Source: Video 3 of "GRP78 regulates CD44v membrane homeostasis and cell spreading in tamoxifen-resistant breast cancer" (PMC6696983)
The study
The authors work with MCF7-LR cells, a tamoxifen-resistant human breast cancer line, and study two proteins found at the cell surface: GRP78, a chaperone best known from the endoplasmic reticulum, and CD44v, a transmembrane adhesion receptor (the CD44v3-10 variant). They use biochemistry, single-molecule imaging and functional tests.

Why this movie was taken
It is one of three example movies of dual-color single-particle tracking at the plasma membrane of live cells, by TIRF microscopy with photoactivatable tags. Cells on collagen I were transfected with PATagRFP-GRP78 (red) and CD44v-PAGFP (green). Both colors were recorded simultaneously at 30 ms per frame. The single panel shows computed tracks, not raw fluorescence: lines join successive fitted positions of single molecules, on black. A track can begin when a tag is photoactivated and stop when it photobleaches. No GRP78 knockdown or antibody treatment is mentioned for this movie. No clock is printed; many file frames are repeats. Scale bar 50 nm.

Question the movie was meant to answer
How do individual GRP78 and CD44v molecules move in the membrane, and how do their paths relate to each other in space and time?

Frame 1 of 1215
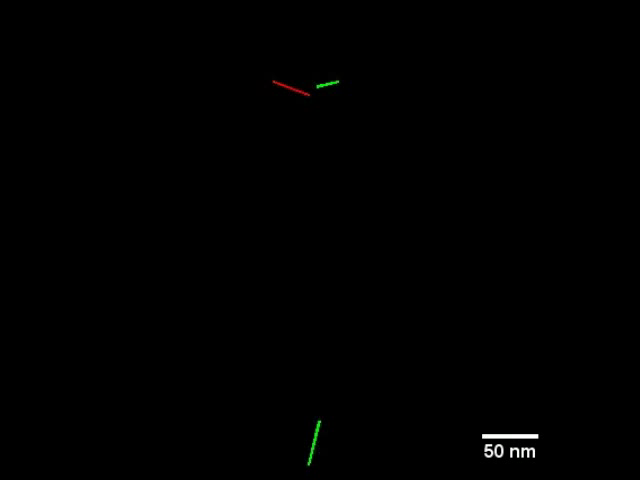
At the basal membrane of a living MCF7-LR cell resting on collagen I, two proteins of different character are being followed one molecule at a time. CD44v spans the bilayer: its ectodomain binds hyaluronan and other matrix ligands, and its cytoplasmic tail can link through ERM proteins or ankyrin to the cortical cytoskeleton, which in endothelial cells holds CD44 still for long periods (PMC7548125). GRP78 is normally a soluble ER chaperone. At the surface it is thought to be held peripherally by partner proteins (PMC12318151), so its motion should reflect whatever it is bound to. The experiment asks whether CD44v could be such a partner, by testing whether the two share space and move together.

So far each molecule has drawn only one short segment. The nearest track ends of one GRP78 and one CD44v lie about 10 nm apart, but those ends belong to different moments: GRP78 is moving away as CD44v moves in, so their simultaneous separation is about 30 nm, then 40 nm. A second CD44v sits alone roughly 300 nm away. The displacements, about 20–40 nm, are small if each spans one 30 ms interval; a freely diffusing membrane protein would typically cover 100 nm or more. That hints at restrained motion, but localization error probably contributes much of such a step. Proximity at one moment does not show binding; sustained joint movement would be stronger evidence.

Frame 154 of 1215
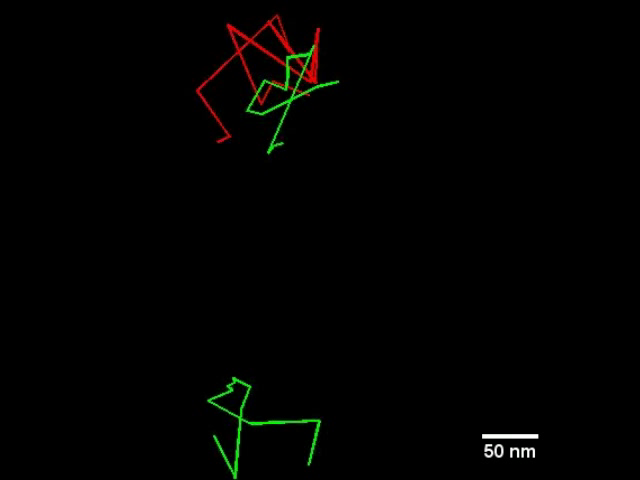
GRP78 and its neighbouring CD44v both stay within overlapping patches of membrane, each roughly 80 nm across, probably held in the same nanodomain, cortical-actin compartment or complex. Their paths double back and cross instead of spreading. Crossing paths are not constant contact, however: the simultaneous gap closes to about 10 nm once, opens to about 80 nm one step later, and then swings mostly between 20 and 60 nm. GRP78 twice comes back from distant points to nearly the same spot, which may be a transient binding site. Some steps of both proteins reach about 100 nm, so my earlier hint of restraint from short steps was premature; the better evidence is that they keep turning back. The lone CD44v covers a similarly small area without a visible GRP78, so confinement does not require it, although unactivated molecules are invisible.

Late on, GRP78 and its neighbour leave their earlier ground in the same step, each jumping about 100 nm toward the same side and ending about 60 nm apart. This looks like joint movement, but the distant CD44v shifts about 60 nm in much the same direction at that very step before turning back. Membrane movement or drift therefore probably contributes, and chance remains possible; binding remains unproven.

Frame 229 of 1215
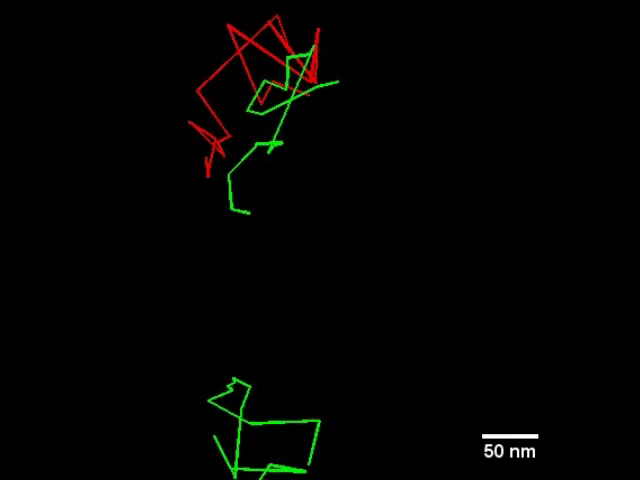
GRP78 and CD44v keep company loosely rather than moving as one rigid unit. CD44v first steps about 25 nm toward GRP78. While CD44v then barely moves, GRP78 jumps about 45 nm away, opening the gap to about 65 nm. GRP78 comes back just as CD44v steps about 35 nm toward its patch, and the two then take similar steps of about 30 nm in the same direction, staying roughly 30–40 nm apart. GRP78 then doubles back while CD44v goes on slightly, reopening the gap to about 65 nm. A flexible or intermittent association, or simply a shared membrane domain, would fit; localization error also adds to the apparent separation.

Both paths now extend about 150 nm, so the earlier patch was not a permanent corral. Each molecule appears to have settled temporarily in new ground, as in the hop diffusion described between actin-bounded compartments in other cells, though no barrier is visible here. The distant CD44v shuttles across its own area and then leaves the plotted field. It exits in the same step, and on the same heading, as CD44v's move toward GRP78, so drift could contribute there; GRP78 moves another way at that moment, so drift alone is insufficient.

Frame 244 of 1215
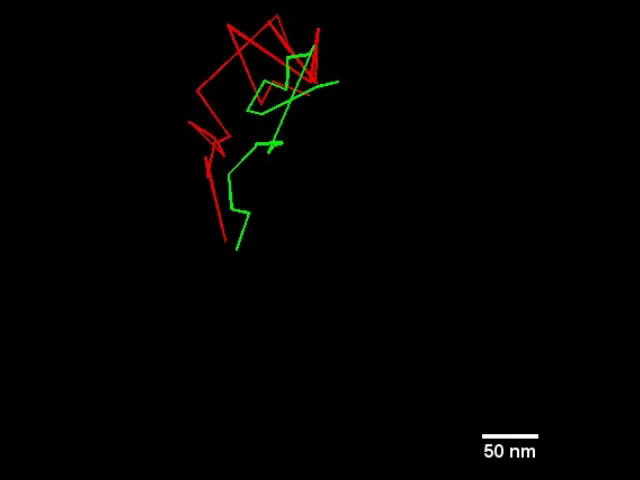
GRP78 and CD44v come back together, consistent with a loose or intermittent association re-forming, or with two molecules meeting again in a shared membrane compartment. GRP78, which had been jittering in place, jumps roughly 80 nm, while CD44v steps about 35 nm toward the same side. Their paths converge, closing the gap from about 65 nm to about 13 nm, nearly as close as they have been at any shared moment so far. That is probably within localization error, so they could be in contact, but this separation cannot prove it. The unequal steps look more like GRP78 catching up than a rigid complex being carried along.

The distant CD44v's whole track is gone. Its tag may have bleached, or the molecule may have moved out of range; nothing here shows internalization. Losing it also removes the only independent reference for drift, although drift alone would not bring the pair together.

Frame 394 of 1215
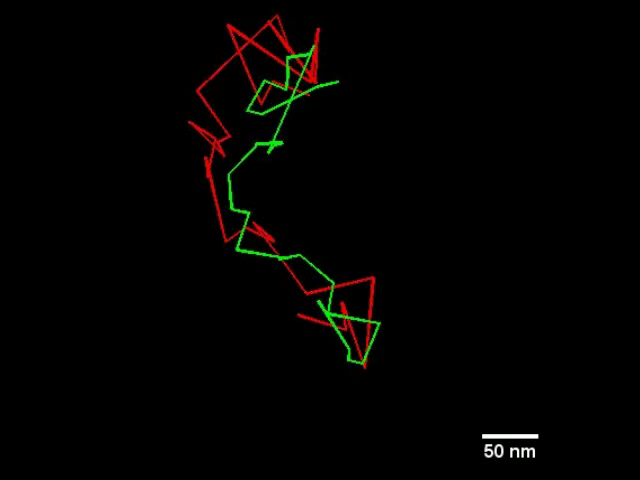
GRP78 and CD44v now travel as companions, the best support so far for a physical link or a shared moving membrane domain. CD44v leads at first while GRP78 hesitates. CD44v then almost pauses, and both set off in the same direction. Their paths follow the same bend, step sideways together and make a sharp turn, where their nearest positions lie within about 5 nm. From there both double back, after each has moved about 150–170 nm from its position at the last encounter.

Separation still swings up to about 50 nm and ends near 20 nm, so a rigid one-to-one complex looks unlikely unless localization error is large. A flexible tether, repeated rebinding or confinement in one domain would fit. Both again turn within a small patch, probably another temporary stop. Chance meeting is now less convincing; common stage or membrane movement remains possible without the third track, although unequal steps mean it cannot explain everything.

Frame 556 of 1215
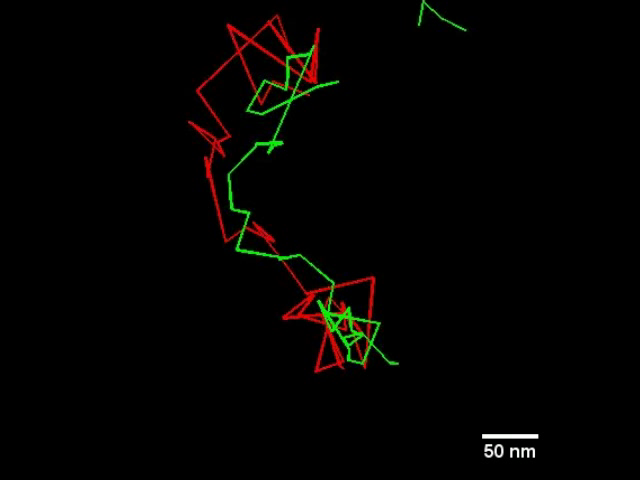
GRP78 and CD44v settle together in the new patch, which supports the temporary stop suggested earlier. Both retrace ground within overlapping areas, GRP78 over roughly 70 nm and CD44v over only about 40 nm, probably held in one nanodomain, cortical-actin compartment or loose complex. CD44v moves less, mostly in steps of about 10–25 nm, while GRP78 repeatedly swings around 40 nm to either side and back. That contrast would fit a restrained CD44v with a loosely or intermittently attached GRP78, although poorer localization of GRP78 could also exaggerate its swings. Meanwhile the gap varies between about 5 and 45 nm.

At the end CD44v leaves the patch, moving about 40 nm, and GRP78 makes a similar-sized shift on a different heading, leaving them about 50 nm apart. A second CD44v, newly activated or entering from outside the plotted field, appears about 300 nm away and also steps broadly the same way. Common membrane or stage movement may therefore contribute to this last shift, so it adds little evidence for binding; the shared confinement is more informative.

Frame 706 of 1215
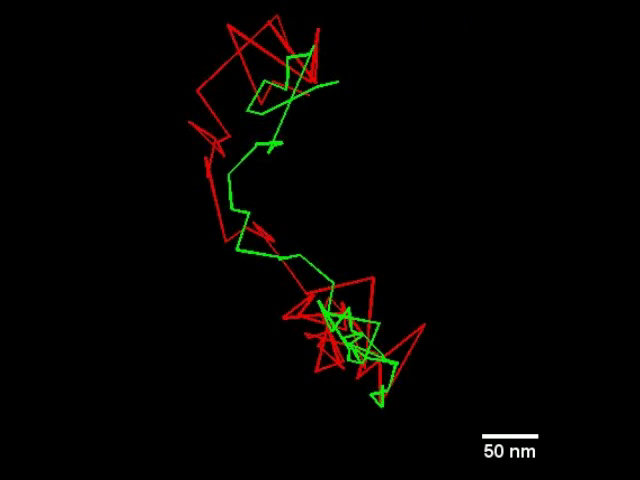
CD44v and GRP78 make another loosely coupled move, and this time they set out together. CD44v's departure in my last note proved to be only an excursion: it re-enters the shared patch, while GRP78 works along the opposite side about 30–50 nm away. Both then step outward at once on similar headings, GRP78 by roughly 70 nm and CD44v by about 45 nm, closing the gap to under 20 nm; GRP78's end point there is partly hidden under CD44v's track. They go on almost side by side to ground about 30–40 nm beyond CD44v's earlier farthest point. The distant CD44v moves less than 10 nm during the joint step, so drift cannot account for it, which makes this some of the best evidence yet for a shared carrier or link.

GRP78 does not stay fixed there. It springs about 80 nm away and comes back to within roughly 25–35 nm, while CD44v turns in an area only about 20 nm across. This fits CD44v held by actin or matrix contacts, with GRP78 repeatedly releasing and rebinding, though a shared domain or a localization outlier could also explain the swing.

The distant CD44v zigzags locally before its track disappears, probably through bleaching or exit. Some of its other steps do resemble the pair's, so common movement may contribute at those moments.

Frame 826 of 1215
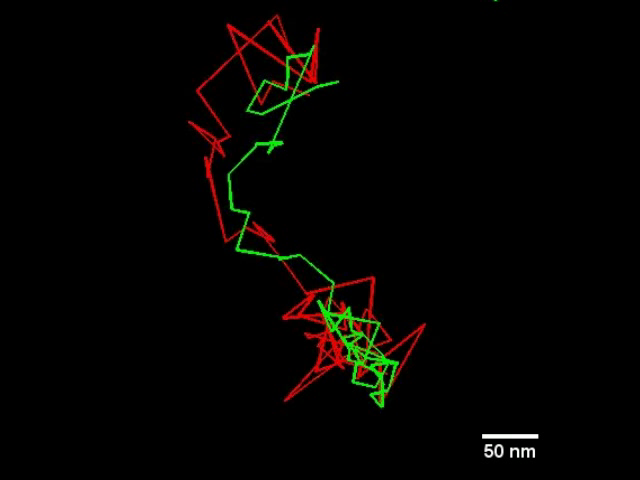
GRP78 and CD44v fall back into their shared patch, so the advance in my last note looks like another excursion within one holding area rather than a move to a new one. CD44v retreats about 20–30 nm toward its earlier track, then loops in short steps over ground only about 30 nm across, as expected if actin or matrix contacts restrain it.

GRP78 ranges much more widely. It works over the far side of the patch, springs roughly 80 nm outward and returns, then crosses to the opposite side and finally comes back to within about 10 nm of CD44v. These repeated returns fit a loose tether or release and rebinding around a slower CD44v. Independent wandering inside one domain, plus poorer localization of GRP78, could look similar.

Another CD44v appears about 340 nm away at the edge of the plotted field, newly activated or arriving; its track is too short to test for drift.

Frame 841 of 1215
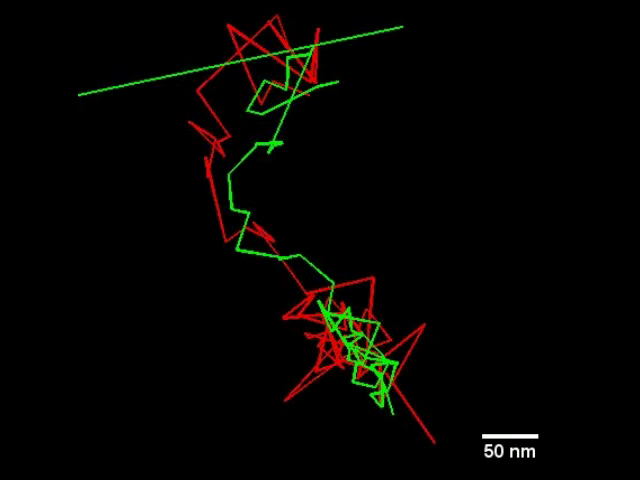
GRP78 and CD44v step out of their shared patch together, supporting continued loose coupling or a domain that shifts with both. GRP78 jumps roughly 65–80 nm and CD44v about 35 nm on similar headings, continuing away from where they started. Because GRP78 overshoots, the gap reopens to about 45 nm, again favouring a flexible or intermittent link over a rigid complex. Earlier outward steps often reversed, so this may be another excursion.

Another CD44v now draws one straight segment about 300 nm long. If this is one molecule's 30 ms step, it is compatible with nearly free diffusion, suggesting that CD44v can be mobile when not anchored and that the paired CD44v is restrained. A wrong link between two separate molecules could also produce the line. It crosses only the pair's old paths, so it shows no encounter. The CD44v at the field edge is gone, leaving no reliable drift reference.

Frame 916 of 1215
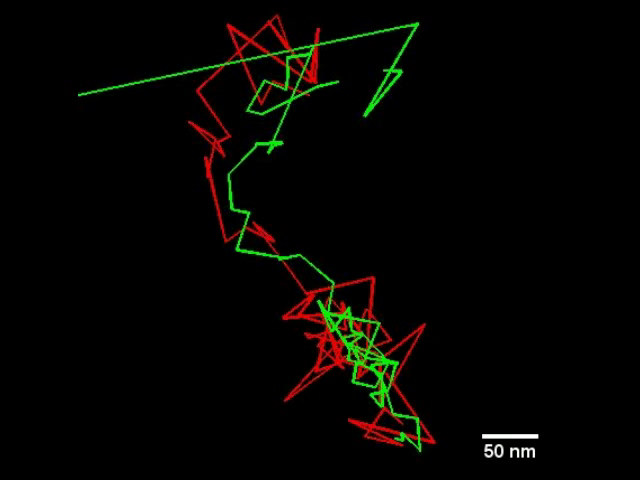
GRP78 and CD44v stay together on the new ground at the edge of their old patch, so their last outward move has held rather than reversing like the earlier excursions. CD44v advances in two steps of about 20–30 nm, turns back, and then barely moves, probably caught again by actin or matrix contacts. GRP78 swings about 80 nm back past CD44v, leaving them about 60 nm apart, then shuttles to and fro in progressively shorter steps: the gap falls to about 15 nm, reopens to about 35 nm, and ends near 15 nm. Repeated returns like these fit a loose tether or rebinding, though a shared compartment would also serve.

The newcomer CD44v extends its long line by only about 15 nm, then steps about 95 nm, doubles back and slows. It may have become transiently confined after a free run, but this weakens my nearly free diffusion reading: the first long line could be a linking error. Its steps mostly do not mirror the pair's, so common drift does not explain their return.

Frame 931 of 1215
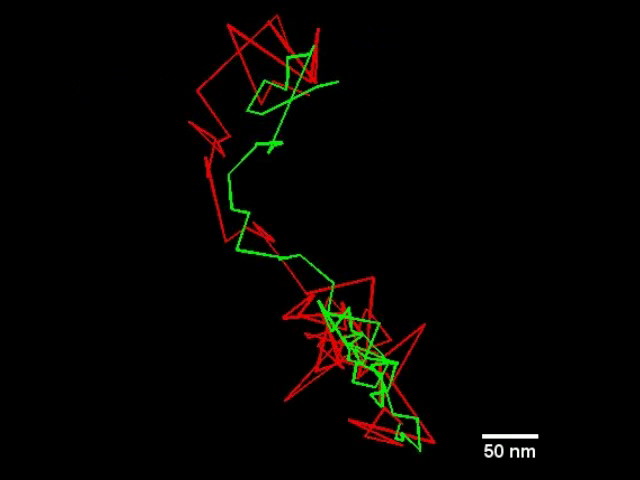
CD44v steps about 15 nm to GRP78's last plotted position, and their track ends now nearly coincide, within about 5 nm. This time CD44v closes the gap: GRP78 shows no clear new displacement, either because it barely moved or because it was not localized at this step. Until now GRP78 has mostly made the long returns to a slower CD44v, so this small approach fits a flexible or intermittent link in which either partner can shift. However, 15 nm is close to what localization error alone could produce, and overlap at one moment does not show binding. Their continued stay on the new ground is the firmer evidence for a shared holding site or complex.

The separate CD44v's track has disappeared after its brief slowdown, probably through bleaching or loss of the molecule from tracking. It was too short-lived to establish whether that CD44v was truly confined, and no independent drift reference remains.

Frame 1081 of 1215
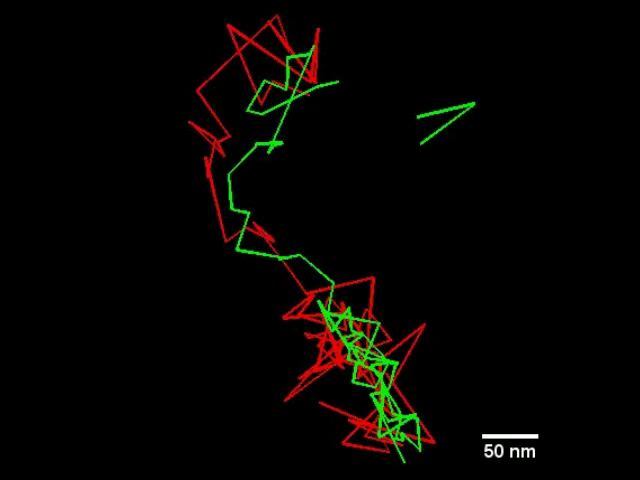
GRP78 and CD44v fall back into their old patch and then return to the outer ground, so my claim that their last outward move had held was too strong: the two areas look like connected parts of one holding region. CD44v retreats about 40 nm in small steps. GRP78 reaches about 80 nm back and then crosses to the far side, opening the gap to about 80 nm, before it comes back and meets CD44v, apparently within about 10 nm, where its end is partly hidden under CD44v's track. From there both move out again. The round trip again fits a flexible link or a common domain, with CD44v more restrained.

They do not stay tightly together. After another approach to about 10 nm, GRP78 swings to the side, leaving about 50 nm between them. CD44v then heads outward about 60 nm, but GRP78 draws no new segment at that moment, so the 90 nm between the track ends may not be a true separation. Release from CD44v is possible, though earlier wide gaps closed again.

Another CD44v, about 280 nm away, takes two nearly opposite steps of 50–60 nm just as the paired CD44v steps about 40 and then 30 nm along nearly the same headings. Matched reversals in molecules so far apart suggest that common membrane or stage movement adds to the joint motion here.

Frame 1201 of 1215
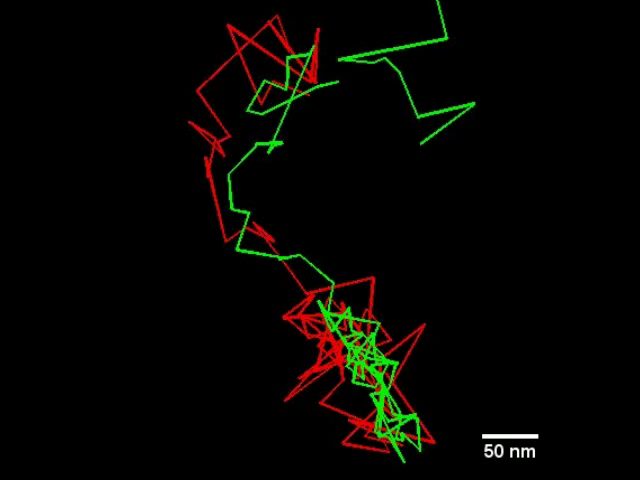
GRP78 and CD44v both fall back into their old patch, but this time they do not close up: whenever both are drawn anew they lie about 50–90 nm apart. GRP78 retreats in steps of about 30–45 nm and then works along the far side, near where it first entered the patch. CD44v also retreats, by about 100 nm, retraces a narrower strip and moves to its opposite edge, so the two finish about 85 nm apart. Return to a shared holding region is therefore better supported than direct rebinding, and any link may have been released. Gaps this wide closed again earlier, so a lasting separation is not shown either.

The separate CD44v first drifts about 85 nm in small steps, in roughly the direction of the pair's return, so common movement may contribute. It then reverses by nearly 100 nm and leaves the plotted field while CD44v shifts by only about 20 nm and GRP78 draws no new segment. This CD44v is less restrained at that moment, perhaps lacking the same actin, matrix or domain contacts, and whole-membrane drift cannot explain the difference.

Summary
CD44v spans the membrane and can be restrained by matrix or the cortical cytoskeleton; surface GRP78 is thought to be held by partner proteins. One GRP78 and one CD44v begin about 30–40 nm apart (frame 1) and first wander over overlapping ground roughly 80 nm across. They leave toward the same side in one step (by frame 154), separate by about 65 nm, and converge to about 13 nm (frames 229–244). By frame 394 they have followed the same bend into new ground. There they stay, retracing a holding region that eventually extends about 150 nm. They make outward excursions together (frames 706, 841–931, 1081) and return, but on the last return stay apart and finish about 85 nm from each other (1201). GRP78 swings more widely (median step about 37 nm, against 20 nm for CD44v); CD44v keeps to a narrower strip. Other CD44v molecules appear briefly, without a visible GRP78. The tracks gain a new position every 15 file frames; at 30 ms each the sequence lasts about 2.5 s.

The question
Partly answered. Both molecules alternate between back-and-forth movement in small areas and directed-looking relocation. Their paths are related in space and time: their gap has a median near 37 nm, and their simultaneous steps tend to point the same way (correlation about 0.45), a match that vanishes if one track is shifted by a single step. However, separate CD44v molecules about 300 nm away match the paired CD44v almost as well (about 0.4), so common membrane or stage movement probably supplies part of the shared stepping. It is not the whole explanation: in the joint outward step before frame 706 the distant CD44v hardly moves. The long shared bend (394) is striking, but no third track was present to test it. The movie therefore supports repeated co-movement and shared confinement through a loose link, intermittent binding or a common membrane domain. It does not prove direct binding. Co-immunoprecipitation from other cells shows that the two can form a complex (PMC12834970). Separations range from under 5 to nearly 90 nm, localization error is unknown, and this is one selected pair without a perturbation.

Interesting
1. GRP78 lies on the same side of CD44v in nearly nine of ten positions, by about 27 nm on average, at the start, in transit (frame 244) and in the holding region (1201). It could be attached through an intermediate, but so steady an offset is just what color misregistration would give. The offset is clear, its cause uncertain; test with two-color beads, swapped tags and a tandem-tagged control.

2. CD44v retraces an elongated strip, about 155 by 45 nm, while GRP78 spreads around it over about 170 by 145 nm (frames 916, 1201). Cortical actin or a collagen-associated adhesion might guide CD44v, although drift along one axis would also stretch the strip. The shape is clear, the cause speculative. Image actin, adhesions and fiducial beads alongside the tracks, apply latrunculin, or use CD44v lacking its ERM- or ankyrin-binding sites.

3. CD44v may have different mobility states: unpaired molecules take somewhat longer steps (median about 29 nm, against 20 nm), and one covers nearly 100 nm before leaving the field (frame 1201). Yet the paired CD44v also jumps about 105 nm once (by frame 154). GRP78 association might slow CD44v, or restrained CD44v might recruit GRP78. Low confidence, because tracks are few, unactivated GRP78 is invisible, and the 300 nm line (841) may be mislinked. Compare diffusion across many tracks with and without surface GRP78.

